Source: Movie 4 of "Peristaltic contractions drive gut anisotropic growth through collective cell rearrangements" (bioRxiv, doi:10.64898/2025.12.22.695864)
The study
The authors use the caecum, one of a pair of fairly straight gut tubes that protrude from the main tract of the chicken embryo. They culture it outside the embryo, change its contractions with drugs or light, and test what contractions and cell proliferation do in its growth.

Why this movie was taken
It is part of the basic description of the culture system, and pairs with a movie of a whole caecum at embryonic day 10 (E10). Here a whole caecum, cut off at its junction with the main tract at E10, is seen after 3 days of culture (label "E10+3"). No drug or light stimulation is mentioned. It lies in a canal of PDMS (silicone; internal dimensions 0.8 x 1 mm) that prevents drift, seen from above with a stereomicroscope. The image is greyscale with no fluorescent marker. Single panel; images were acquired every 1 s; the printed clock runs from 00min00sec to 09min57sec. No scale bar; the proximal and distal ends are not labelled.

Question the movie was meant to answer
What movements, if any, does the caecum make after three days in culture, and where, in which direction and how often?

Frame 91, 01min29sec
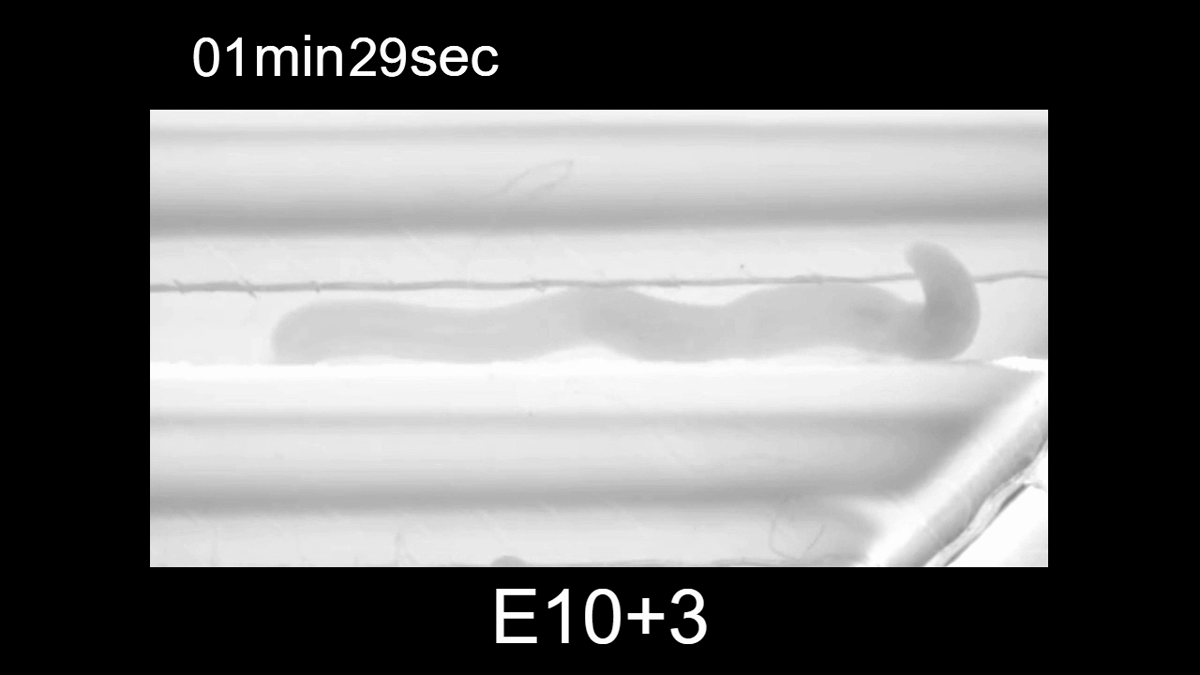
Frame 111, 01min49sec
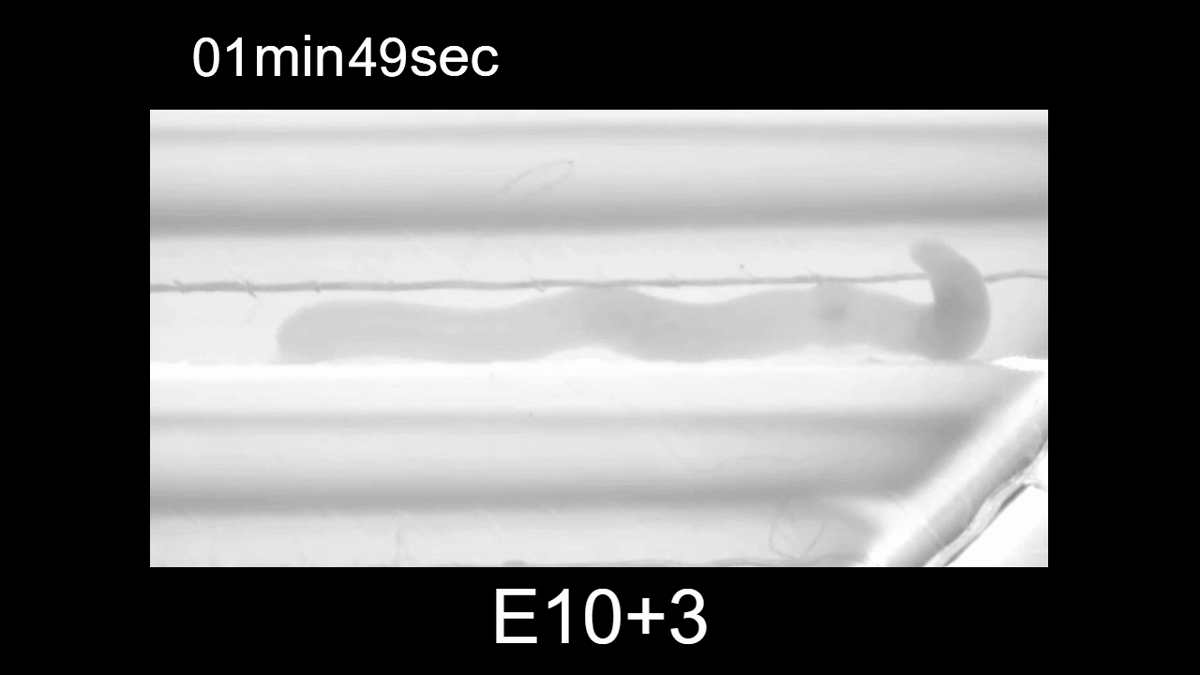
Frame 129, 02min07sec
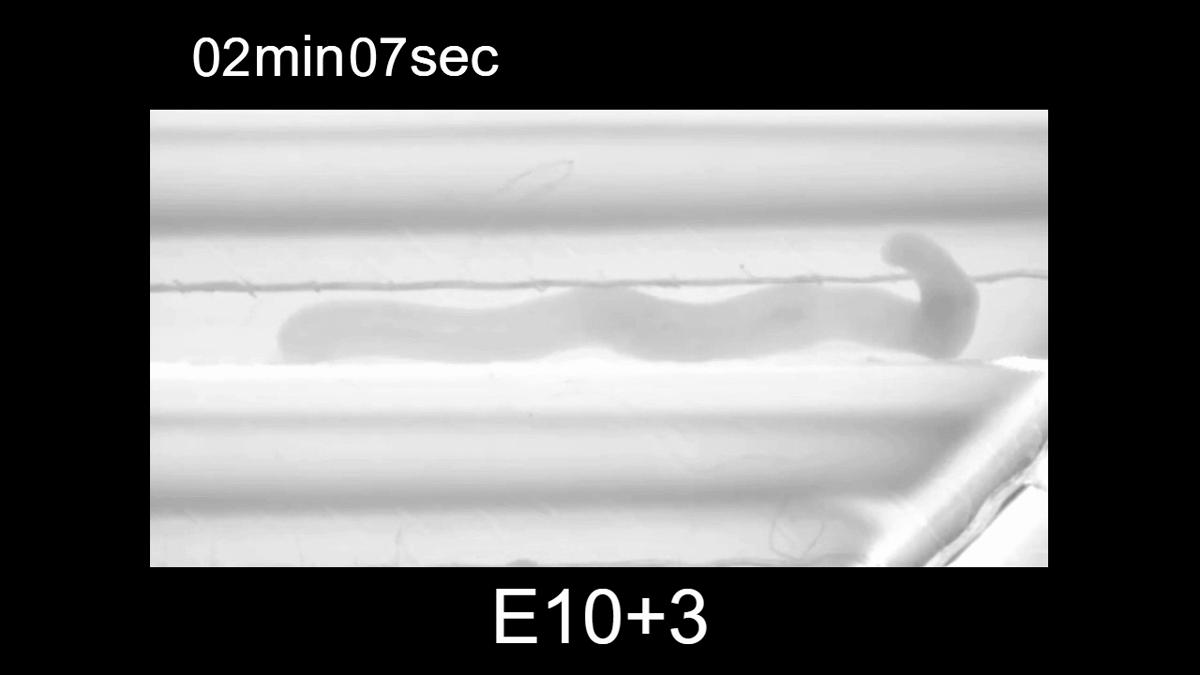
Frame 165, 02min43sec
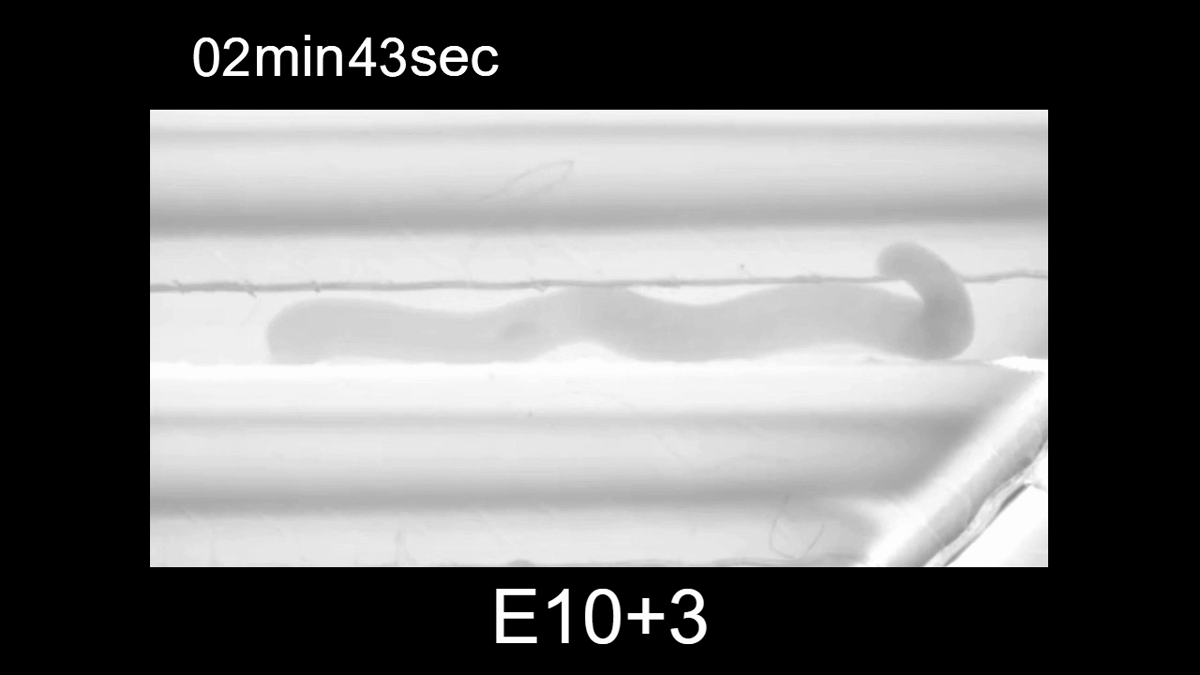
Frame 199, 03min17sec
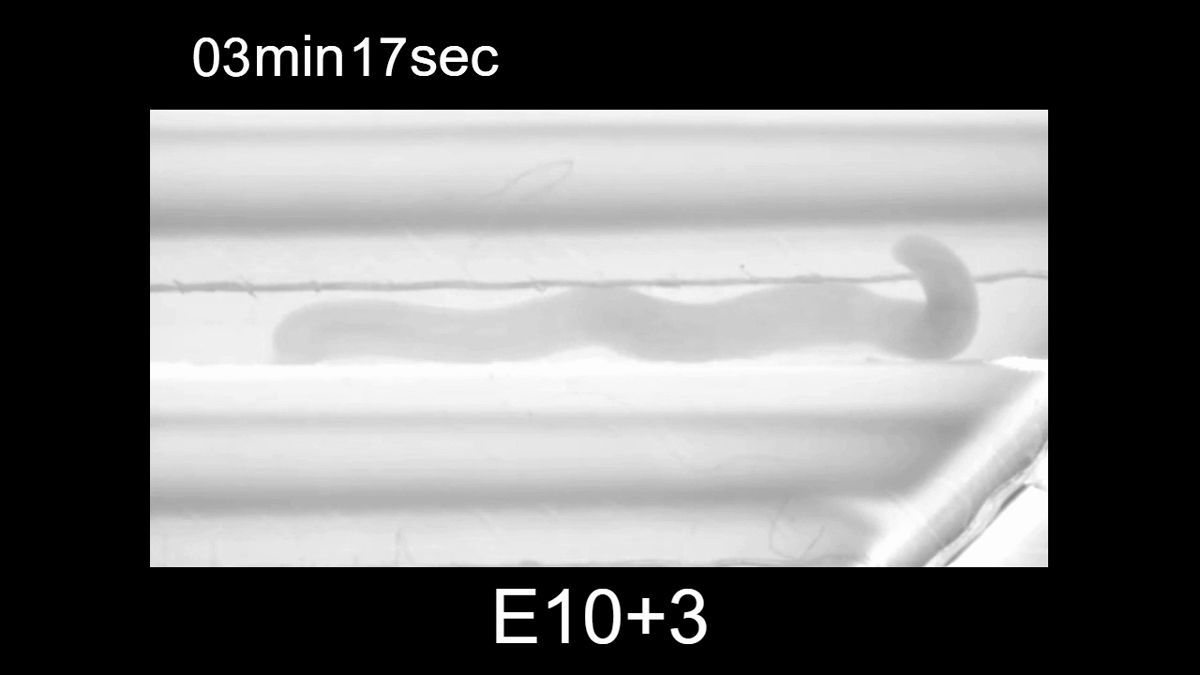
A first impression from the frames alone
Two head-on collisions five minutes apart end at nearly the same place. Seen: near 1:52 and again near 7:00 an inward wave and a hook wave squeeze a dark patch between them and both stop, at almost the same position along the shaft. The site is not a fixed block, because other waves pass through it in both directions, such as those near 2:05 and 8:55. Inference: a repeated meeting point implies a similar delay between the two ends each time. They may be loosely coupled, with stretch, luminal pressure or a neural signal from one end triggering the other. Coincidence with n=2 is the main alternative.

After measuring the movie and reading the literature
Two waves met twice at one spot
In one cultured chick caecum, waves from the two ends met and cancelled twice at the same spot; the waits before the meetings differed by 8 seconds and two events are too few to tell chance from linked ends, though a published figure hints that such meetings cluster.

What could not be done comes first. The claim of linked ends needs many collisions, and a test with nerves silenced or the lumen opened. This movie holds two clear collisions in one specimen, so cause is untested.

The observation itself holds. Contraction waves start at the cut proximal end (left) and at the hooked distal tip (orientation from Fig. 1f). Two of two shaft meetings, near 1:53 and 7:01, end within 10 px of each other, well under one tube width. Width and brightness agree. Five other waves cross the place, three leftward and two rightward, so it is no block. The leftward wave near 2:05 begins beside the collision, not at the tip. Two small proximal waves die further left without a partner, so waves also stop on their own.

The step from 'same place' to 'same delay' fails as stated. The measured delays were 34 and 26 s, and a faster second proximal wave offset the difference. Waves slow about fourfold in the distal half, in 7 of 7 measurable traces. Random timing would therefore put 69% of meetings there, and two within 10 px about 5-10% of the time.

Other evidence pulls the other way. In Movie 2 one E11 caecum has two meetings 9 px apart, about a 5% chance on rough speeds, and each distal partner arises just after a proximal wave has passed. The paper's own E10+3 kymograph, apparently another recording, shows about six of eight or nine meetings in one narrow band, by eye. With Movie 4's speeds that would be rare, P=0.002-0.005, though the band was chosen after the fact and the speeds are borrowed. Two ends with similar periods would give such a run without any coupling. Movie 1 sites are distal but scattered, and Movie 3 has one clear V and no repeat.

Cancellation of opposite waves, and repeated cancellation in one region, are published for the chick main tract. End sources in the caecum are published too. The source paper plots the meetings without comment. What is left is a caecal instance of a known kind.

Judgement (inference): chance timing with slow distal conduction about 60%, non-random timing about 33%, of which true end-to-end coupling about 20%. A long recording of one E10+3 caecum, with collision sites compared with shuffled onsets, would decide it.

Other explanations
1. Non-random relative timing of the two ends (coupling by nerve, lumen or stretch; an echo of an earlier wave; or merely similar periods, which need no coupling): about 33%. For: Fig. 1f clustering and the Movie 2 pair; in Movie 2, 2 of 2 distal partner waves arise as a Λ at about 80 px seconds after a proximal wave passed there. Against in Movie 4: unequal delays; the two meetings are not consecutive, as 3 waves ran right through leftward between them; no proximal wave precedes the first event within the recording.
2. Fixed block or weak spot at the site: about 3%. Against: 5 crossings, both directions.
3. Each wave fading by itself: about 3%. It does happen (2 minor proximal waves in this movie at s≈300-350; most in Movie 3), but here both partners share one vertex in place and time.
4. Imaging artefact: about 1%; brightness and width agree.

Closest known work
Nearest: PMC5319669 (opened, keyword passages): chick gut E5-E9; opposite waves annihilate with V-shaped endings, and at E6-E8 waves from two sources annihilate repeatedly near the umbilicus; motility insensitive to tetrodotoxin. Same: two sources, cancellation, a stereotyped meeting region. Differs: main tract, no test of relative delay.
PMC11903454 (opened, long section and keywords): same group; caecal origins concentrate at the ends by E12, a forced contraction resets local rhythm, many P1 waves vanish near D3 at E10. No collision-site map in the parts read.
PMC9465477 (opened): simulation where colliding waves annihilate 'as is observed experimentally', without pacemaker or neurons.
PMC8874353 (opened, keyword passages): map of wave origins; none on collision sites found.
Left as new: only the caecal instance, 2 collisions at one distal site, with the speed profile and unequal delays.

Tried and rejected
Equal delay each time: measured 34 and 26 s. Fixed block: 5 crossings. My first verdict, that coupling is simply not supported, was too strong once Fig. 1f and Movie 2 were tested against chance; changed to cannot tell. Movie 3 endings at x≈620-645: mostly not collisions. A third shaft meeting at 530-590 s: not found, the waves run into the bend. Onset at the hook tip: not measurable, the hook moves. First kymograph window cut half the tube, replaced. Searches for fixed collision sites found nothing closer.

